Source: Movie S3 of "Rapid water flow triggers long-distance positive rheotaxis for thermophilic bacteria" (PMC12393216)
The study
The authors film Thermus thermophilus, a rod-shaped, non-flagellated bacterium from hot springs that has type IV pili, on glass at 70°C under a microscope. They use a flow chamber and syringe pump to test how single cells behave on the surface in moving water.

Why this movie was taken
It is a long recording of wild-type cells (strain HB8) in nutrient-free buffer under steady flow. Dark-field microscopy, one panel: cells appear bright on black, with no fluorescent marker. Water flows from the right (blue arrows, pointing left) at about 40 µm/s near the glass. The yellow line is the whole trajectory of one chosen cell, overlaid by the authors and already present in the first frame; it is not a structure in the sample. The meaning of the small symbols on the line is not stated for the movie. Printed clock (h:min:s) runs from 00:00:00 to 01:18:30; 379 frames, so about 12.5 s apart if evenly spaced. Scale bar 50 µm.

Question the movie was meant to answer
Over more than an hour of constant flow, do attached cells change position on the surface, and if so in which direction and how far?

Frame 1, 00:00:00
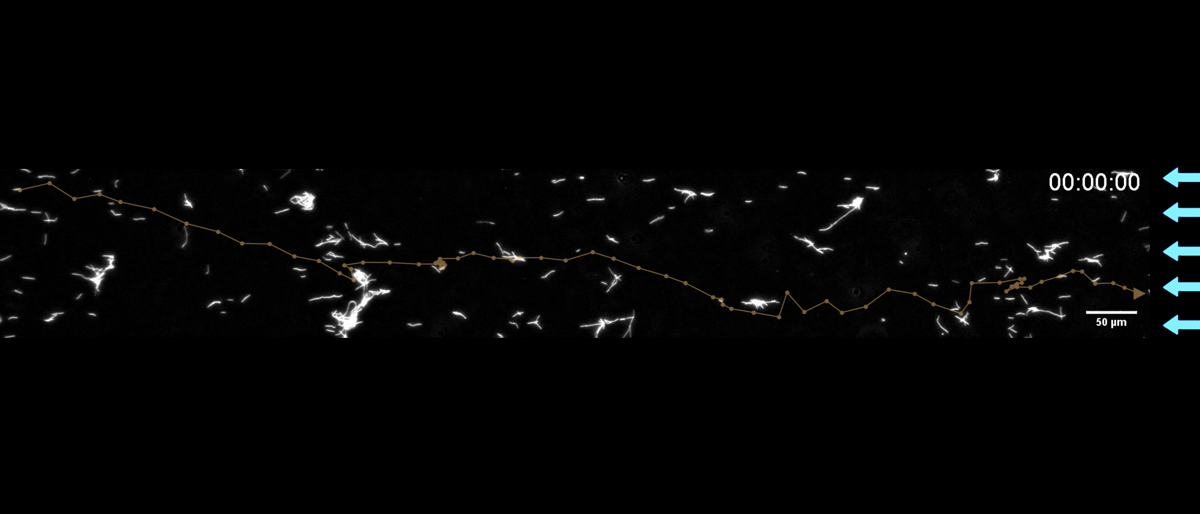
Thermus thermophilus has no flagella, so a cell on glass moves by twitching: type IV pili extend, grip the surface and retract, hauling the body along. In work on this species, pili emerge at the cell poles, with ATPase motors driving extension and retraction. At 70°C the motors work near the organism's growth temperature, though without nutrients the cells must probably draw on internal reserves.

The experiment sets that pulling against drag. Water passing at about 40 µm/s would carry off an unanchored cell within seconds, while a slipping cell would creep downstream. Pili pulling mainly from one pole could instead carry cells across or against the current.

At time zero, the surface is already sparsely colonised by single rods, several micrometres long, alongside long filaments or chains and branched clusters. Many rods lie roughly along the flow axis, as the three singles in the close-up do, which fits bodies swinging like weathervanes from an upstream attachment. The long filament there runs downstream from a dense clump, its free end bending toward the flow axis, probably trailing from that anchor. The authors' overlaid track shows one cell's path will span most of this roughly 1.1 mm field, but a single frame shows neither motion nor its direction.

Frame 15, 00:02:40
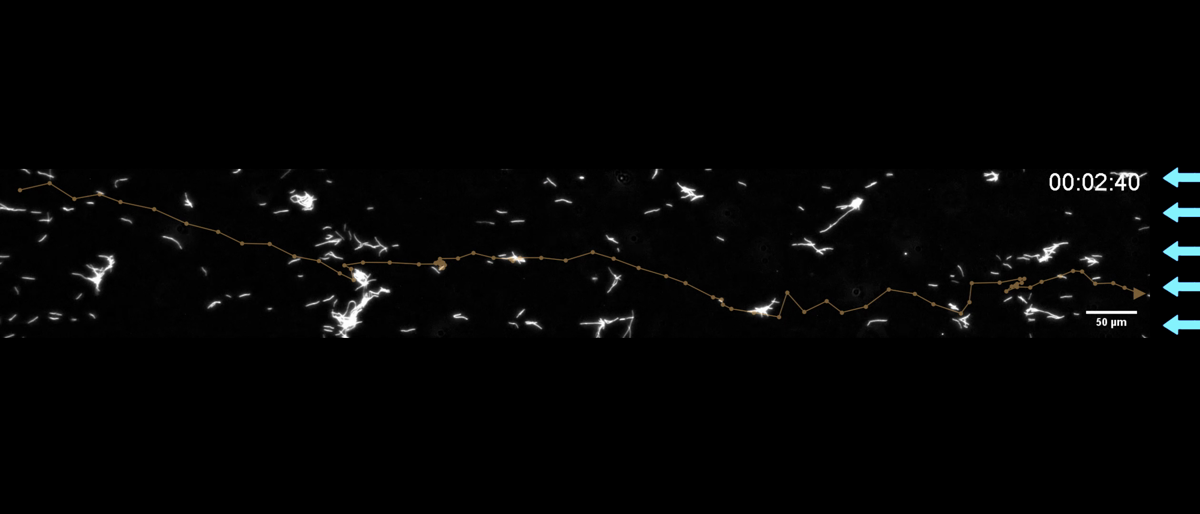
Attached cells are now moving against the current, which drag cannot explain, so they must be pulling themselves along. In the close-up, one long rod lying along the flow advances about 20 µm upstream in the first 90 s, roughly 0.2 µm/s, before reaching a crowd of other cells. Short rods do better, mostly 0.2 to 0.35 µm/s, and the one lying at the downstream end of the authors' track gains about 75 µm (0.46 µm/s), following the line upstream. The likely cause is polar pili: in this species, cells held upright by one pole swing into line with the flow before climbing (PMC12024867), so new pili grip ahead and their retraction pulls the cell into the current. The pili themselves are not visible here.

The response is not uniform. A few rods lose about 25 µm downstream, and one faint rod stays put throughout, perhaps with inactive pili or stuck to the glass. Others change angle or move sideways among neighbours. Large clumps hold position, probably because many attachments pull in different directions, while a filament tethered to one swings its free downstream end. Small rods meet and leave such groups, so these contacts look temporary.

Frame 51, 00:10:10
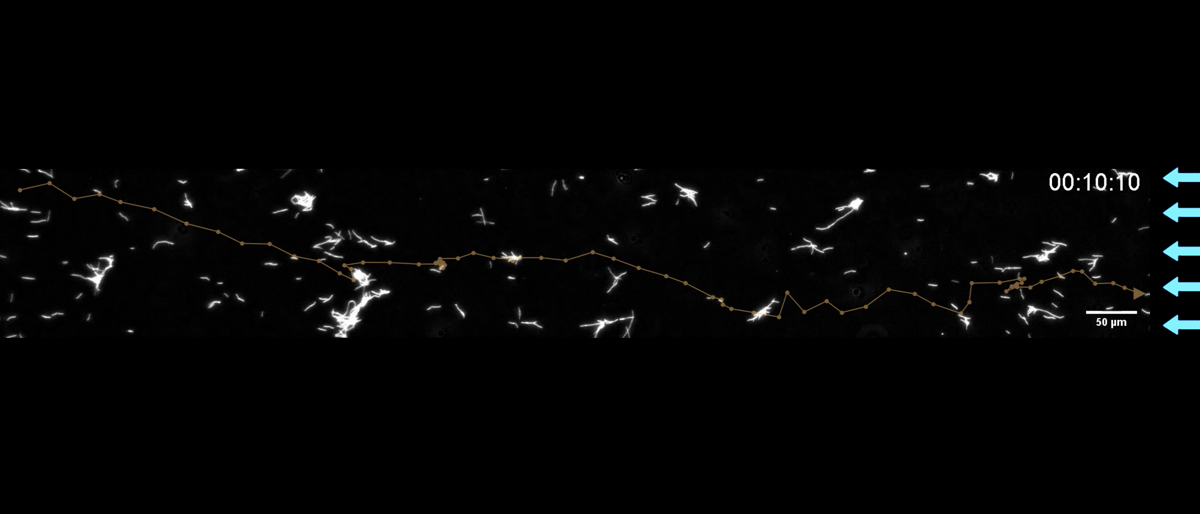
Attached cells travel both ways along the flow, so the upstream pull described earlier is not the whole story. The largest displacement is still upstream: the short rod on the authors' track gains about 210 µm in 450 s, a steady 0.47 µm/s. In the close-up, a rod about 16 µm long instead moves roughly 70 µm downstream in five minutes, while a shorter neighbour pauses and then heads upstream at about 0.2 to 0.4 µm/s until it leaves the area. The long rod's steady 0.2 µm/s or so is far below the water speed, so it is still gripping the glass. Its downstream pole may be pulling, or drag may be peeling off upstream pili as fast as they re-attach; these frames cannot separate the two.

On reaching the faint rod, which has still not moved, the long rod swings across the current and stays crosswise for over two minutes, creeping only slightly. Drag should realign a body held at one end, so it is probably attached at both poles or snagged on its neighbour. The star-shaped cluster stays anchored while its member rods change angle.

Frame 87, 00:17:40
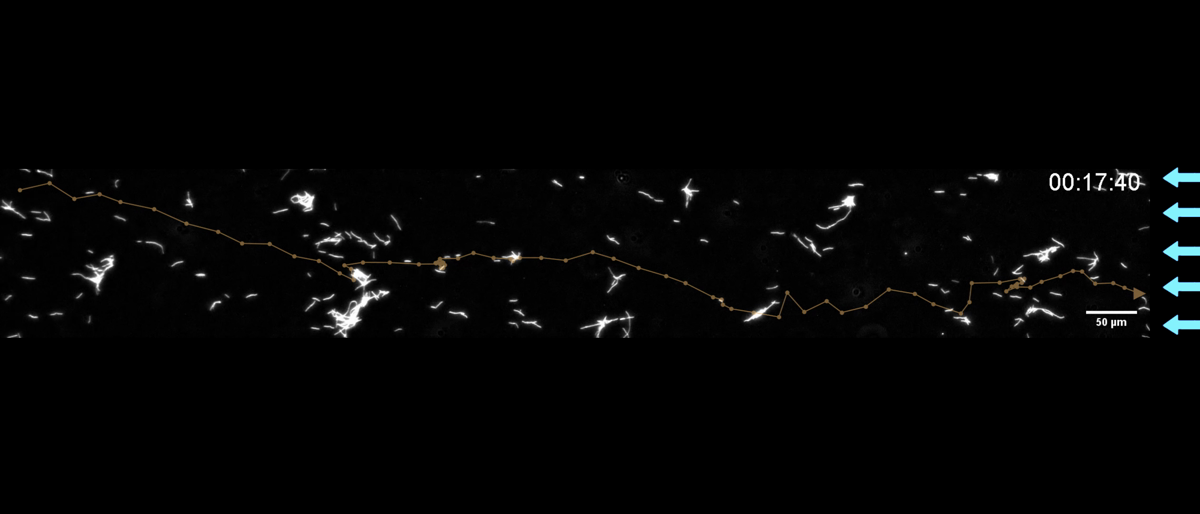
Cells are still moving both ways along the current, and body orientation now seems tied to direction. Mid-field, a rod separates from a partner that hardly moves and travels about 75 µm downstream in six minutes, lying crosswise and then oblique to the flow. Its 0.2 µm/s pace shows it is still attached. Pili at both poles probably hold it broadside while it pulls or slips downstream, so a crosswise posture need not mean the snagging suggested earlier.

In the close-up, what looks like one short rod instead passes the clump upstream and sideways, covering about 60 µm at roughly 0.25 µm/s. The authors' tracked cell gains about 110 µm despite stopping for some three minutes at the edge of a large cluster; it leaves again upstream, so contact delays the climb without ending it. Its identity inside that crowd rests on the authors' line.

Multicellular groups are slower to change. One arm of the star-shaped cluster pivots and parts from its hub, as contacts loosen. The dense clump with the tethered filament holds until about 00:15:00 and then starts to creep, losing about 7 µm downstream. The filament's tip stays nearly still while its clump end bends, so it is probably stuck to the glass along part of its length and is being bent by the moving clump.

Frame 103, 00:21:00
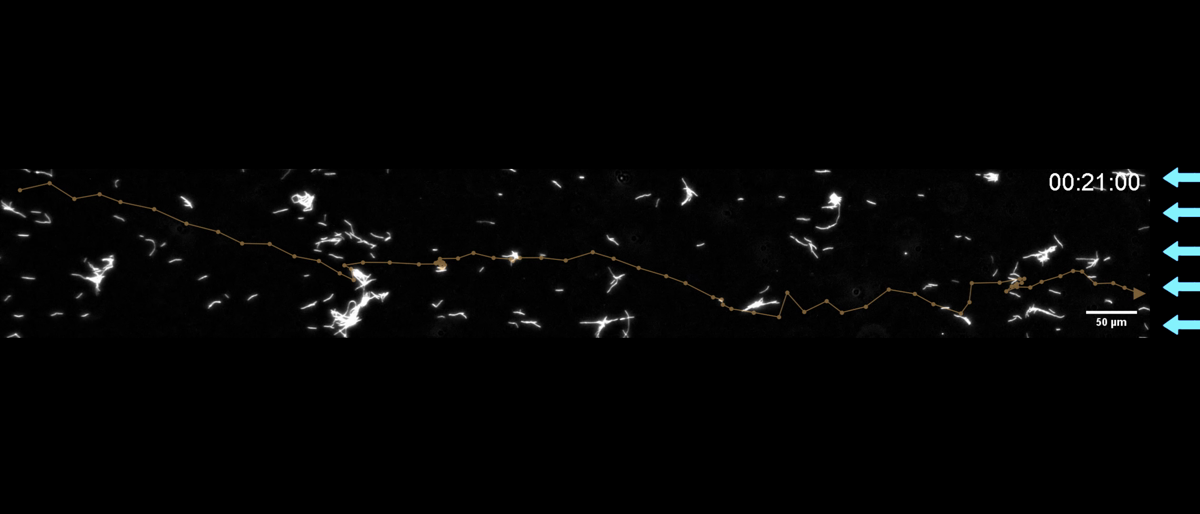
The dense clump holding the long filament is now slipping faster: over this interval it moves about 14 µm downstream, carrying its attached small rods, while nearby rods stay fixed. The filament's far tip also stays put as its clump end steepens, so the tip must be stuck to the glass and the clump is not a fixed anchor. At roughly 0.07 µm/s, drag is probably breaking the clump's many attachments a few at a time, or its cells pull unevenly.

Single cells switch modes faster. One rod travels about 23 µm downstream in 30 s, then turns oblique, slows and drifts sideways, probably as a second pole grips. The authors' tracked cell climbs about 35 µm to meet a pair of rods near 00:19:00 and stays beside them, so a steady climber can halt on contact.

Another climbs upstream at about 0.3 µm/s to touch a row of rods. A blur there suggests a loosely held cell swinging. Soon afterwards the rod is gone, and a similar one appears roughly 20 µm downstream, heading upstream again. It may have lost its grip and reattached, but its identity is uncertain.

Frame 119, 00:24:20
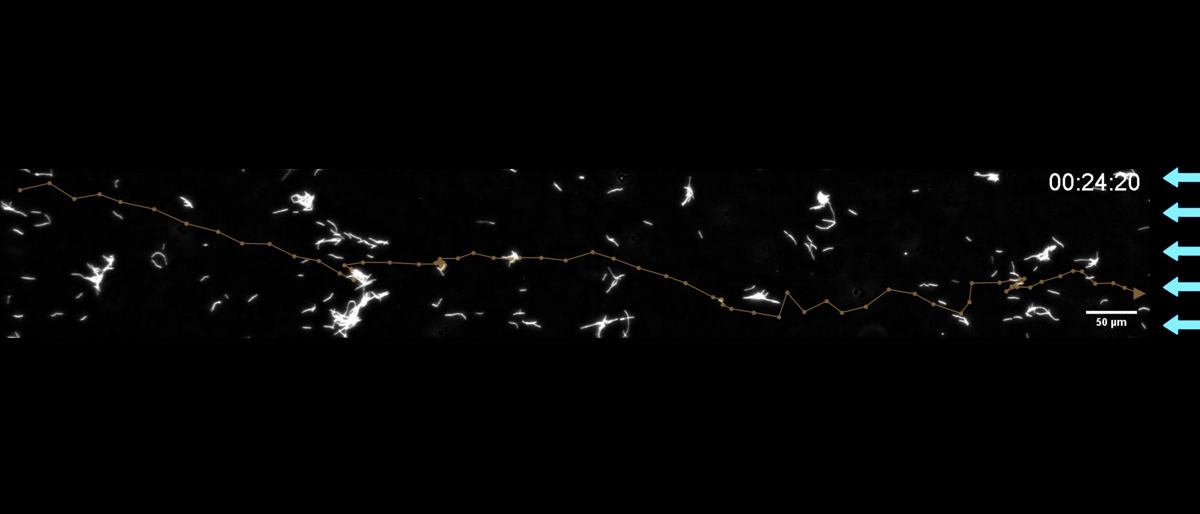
The dense clump keeps losing ground to the current while its filament resists. It slips another 12 µm or so downstream at about 0.06 µm/s, with a brief hitch. The filament now leans the opposite way between clump and elbow, but from elbow to tip it hardly moves, so that whole stretch, not only the tip, is probably glued to the glass. The slow, uneven creep fits attachments failing and re-forming, though unequal pulling by member cells is also possible.

A rod just downstream of this filament instead climbs about 22 µm upstream in 100 s (roughly 0.2 µm/s), meets the elbow with its leading pole and stays there. The filament may block it, or its pili may hold the filament.

In the neighbouring group, a long oblique rod detaches late and ends up several micrometres downstream, turned more crosswise, while its partners barely shift. Farther downstream, a curved filament bends repeatedly and closes into a loop, perhaps because cells along it pull in different directions.

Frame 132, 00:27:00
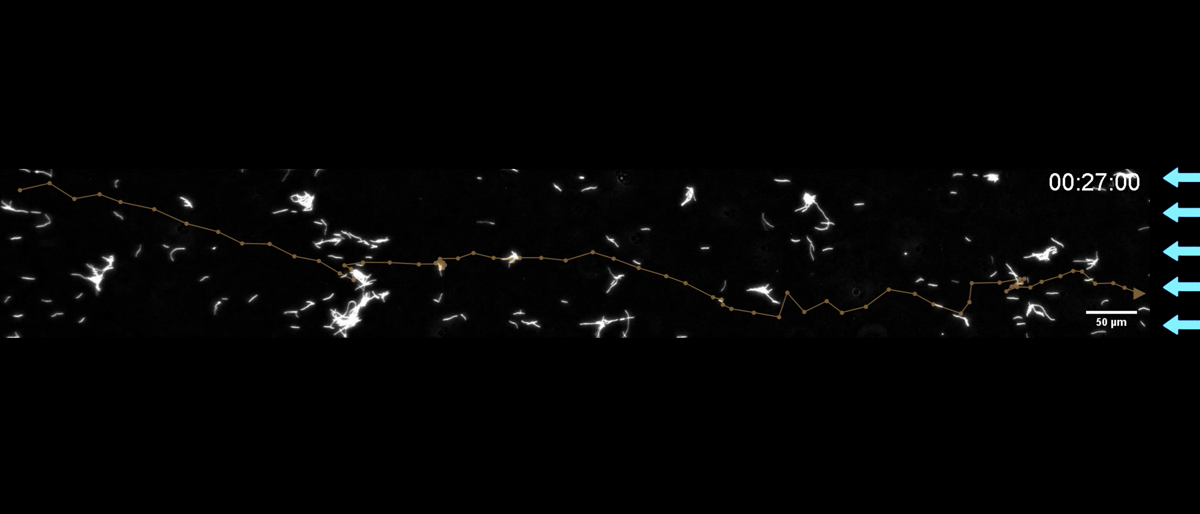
The clump is now dragging its filament with it. It slips another 13 µm or so downstream (about 0.08 µm/s), while the span up to the elbow straightens, as if under tension. The elbow itself gives way by about 6 µm but the tip barely shifts, so the glued stretch inferred earlier is probably peeling, leaving firm hold only toward the tip. The rod parked at the elbow ends up crossing it: its upstream pole stays nearly fixed while the filament slides past, so the rod is gripping glass rather than hanging on the filament.

Single cells still stop and start. One rod leaves the neighbouring group, moves about 12 µm downstream and sideways within 40 s, then halts flow-aligned. A jointed rod, probably two cells end to end, waits over a minute, then goes about 18 µm downstream at 0.2 µm/s, flexing at its joint; a double image at the end suggests swinging on a loose hold. Upstream of the clump, another rod resumes climbing. The distant looped filament reopened within 20 s, so that closure was transient.

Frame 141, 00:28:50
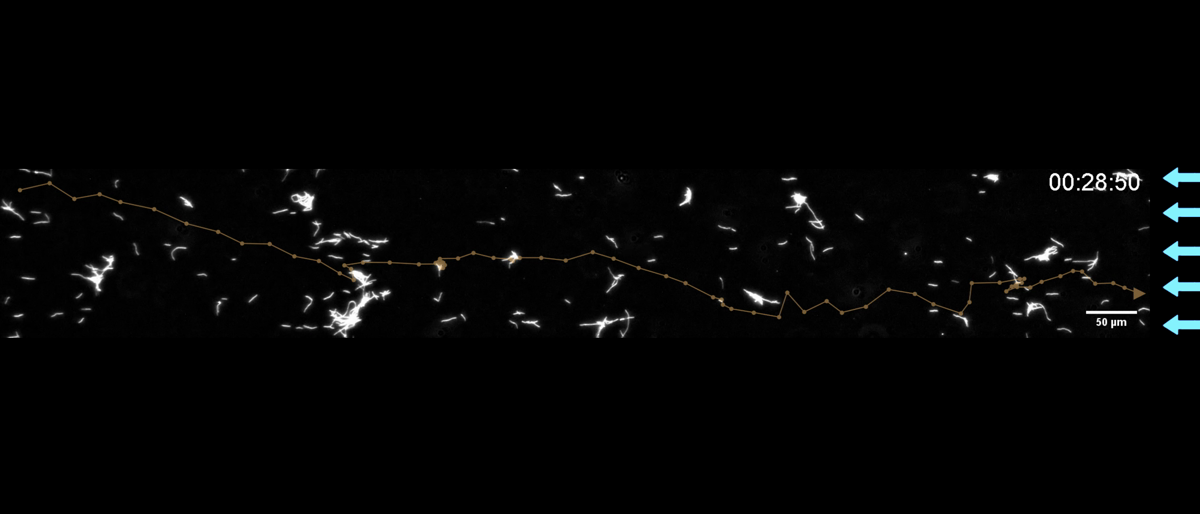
The filament has largely lost its grip on the glass, so clump, filament and the rod crossing it now slide downstream together. The clump slips another 9 µm or so at about 0.08 µm/s, the elbow follows by roughly 7 µm, and the tip, firm until now, gives way by about 5 µm late on. The crossing rod travels some 10 µm with them, so although it seemed to grip only glass, it is now probably held by the filament.

Single cells move in bursts. A short rod turns in place for a minute, then drops about 10 µm downstream within 10 s and nearly stops, as expected if its attachments fail and pili soon catch again.

The jointed rod moves downstream, folds, pauses and edges back upstream. It then vanishes, and a straightened two-part rod appears roughly 20 µm downstream, probably the same pair. Meanwhile, a branched cluster folds its arms into a compact oblique bundle, so cells within groups still rearrange.

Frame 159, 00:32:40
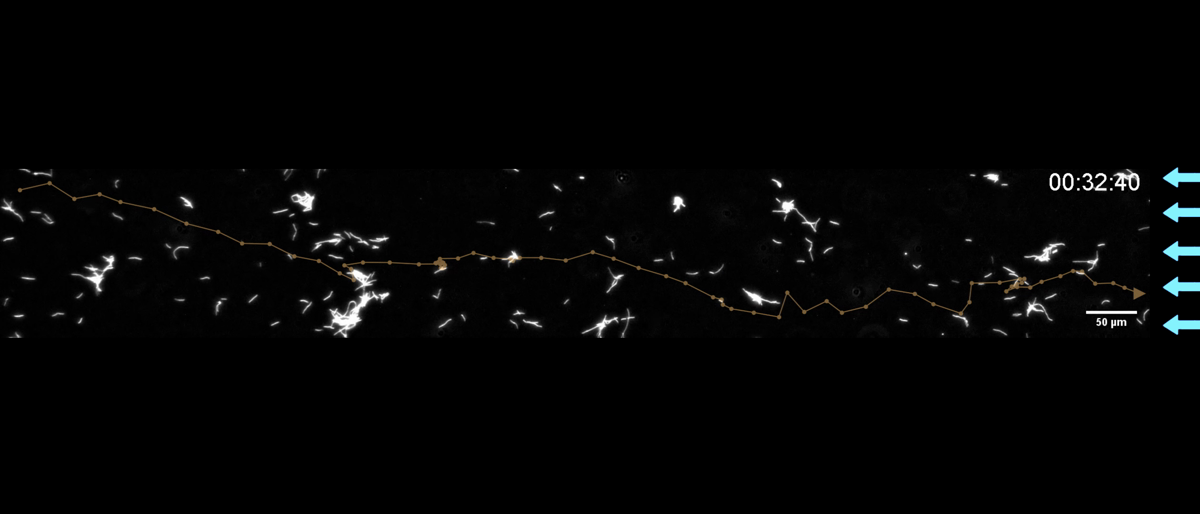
The same current leaves neighbouring cells free to move upstream, sideways or downstream, so each cell's own pili probably set its direction. In the close-up, one short rod gains about 65 µm upstream at a mean of 0.28 µm/s, veering to either side, as if pili pull on successive, off-axis grips. The authors' tracked cell, beside the same two rods for about eleven minutes, leaves near 00:29:50 and climbs some 60 µm at 0.3 to 0.35 µm/s, so its long halt was reversible. The two-part rod instead turns crosswise and travels nearly 40 µm across the flow at about 0.2 µm/s before yielding downstream. Drag alone would not carry it sideways, so pili are probably steering it.

The clump slips a further 11 µm downstream but slows from about 0.07 to 0.03 µm/s, so its hold is partly recovering, perhaps through new pilus contacts. Its filament follows more slowly, while the loop at the far end collapses into a bundle and then splays into a fork. The cells there remain linked but rearrange. A separate cluster contracts from a crescent into a compact knot, consistent with cells pulling on one another.

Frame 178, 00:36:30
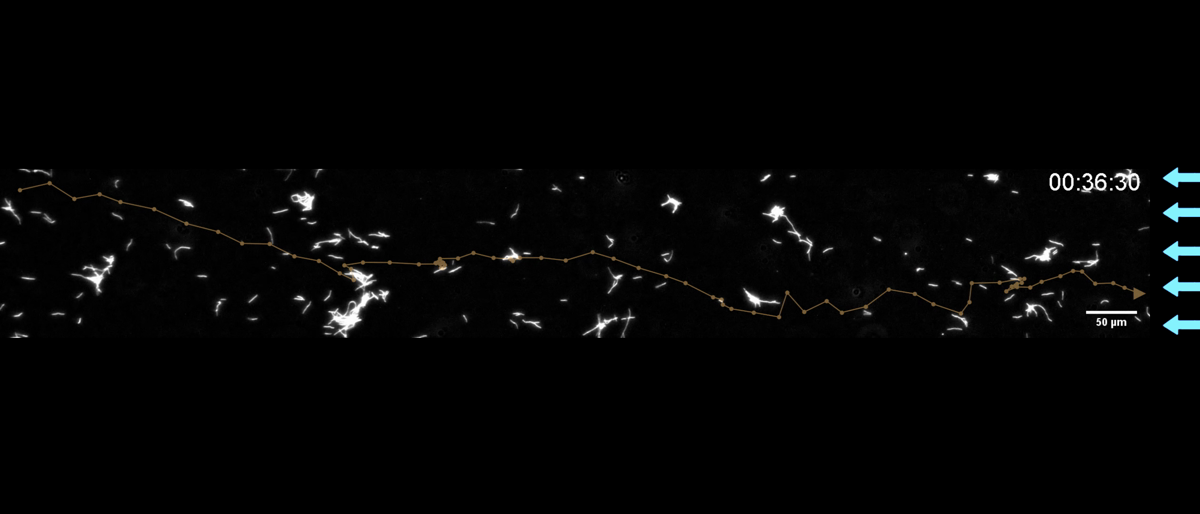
The filament, having slid free, has now linked up with a short chain of rods that is holding firm. Its end rod sweeps about 20 µm through an upstream-pointing posture in two minutes, then settles along the chain's near end. Drag would push a loose arm downstream, so pili probably held or pulled its free end.

The clump still slips about 11 µm downstream at a mean near 0.05 µm/s, so the recovery suggested earlier did not last. Late on it also shifts sideways toward the flow line through the chain, as expected if the linked filament now tethers it, though uneven pulling could do the same.

Single cells again show that direction is individual: one short rod climbs roughly 50 µm upstream at 0.3 µm/s, brushing past a motionless rod, while another edges upstream, then heads downstream, probably the one briefly seen touching the filament. Elsewhere, the compact knot reopens into a star, so its contraction was reversible.

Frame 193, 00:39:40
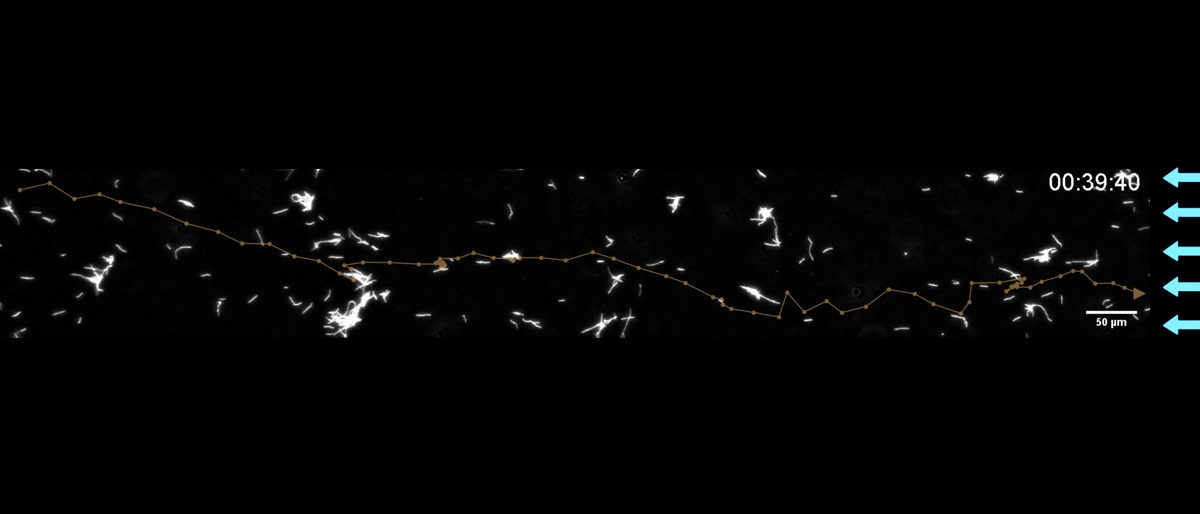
The chain of rods did tether the clump, as proposed, but the link broke under load. The clump first moves about 6 µm downstream and sideways in 40 s, then almost stalls for the next 50 s while the filament straightens and the linking end rod stretches toward the chain. By 38:40 a gap has opened between that rod and the chain. The clump then slips another 6 µm or so downstream and drifts partly back sideways, while the chain barely shifts. The cell-to-cell contact was therefore weaker than the chain's grip on the glass; pili or sticky surface material could have formed that contact.

The freed end rod keeps pointing upstream for at least 40 s, then lies downstream by 39:40, probably swung round by drag once its free end lost support. It now overlaps a short rod that has not moved.

Single cells remain individual. A short rod beside the chain moves only about 4 µm obliquely downstream in 20 s, while the authors' tracked cell, now clear of a small star-shaped cluster, climbs about 75 µm at 0.4 µm/s, too fast and steady for chance reattachment, so its pili are probably pulling almost continuously.

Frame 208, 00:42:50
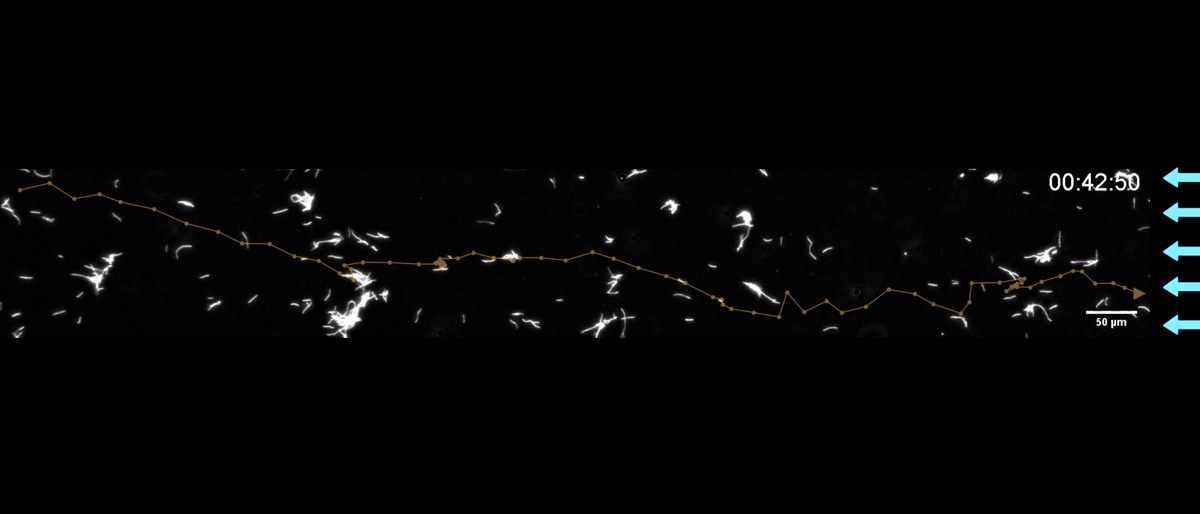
Freed from its tether, the filament now gives way faster than the clump, so the pair swings round in the current. The clump slips about 18 µm downstream at roughly 0.1 µm/s, about twice its recent mean, while the filament's far end covers nearly 40 µm. That end starts upstream of the clump, folds its splayed rods together within 100 s, and finishes downstream of it. Drag probably turns the loosened filament, although pulling between its cells may gather the rods. A short rod parts from the far end and stays fixed, so its grip on the glass outlasts its contact with the filament. Late on, the clump's own arms draw in.

A neighbouring dense bundle holds its ground under the same flow. Single rods still differ: the authors' tracked cell climbs about 80 µm upstream at 0.43 µm/s and another rod about 27 µm in 130 s before almost stalling, while a third, flow-aligned, travels about 55 µm downstream in 160 s. Its 0.34 µm/s is still far slower than the water, so it remains attached.

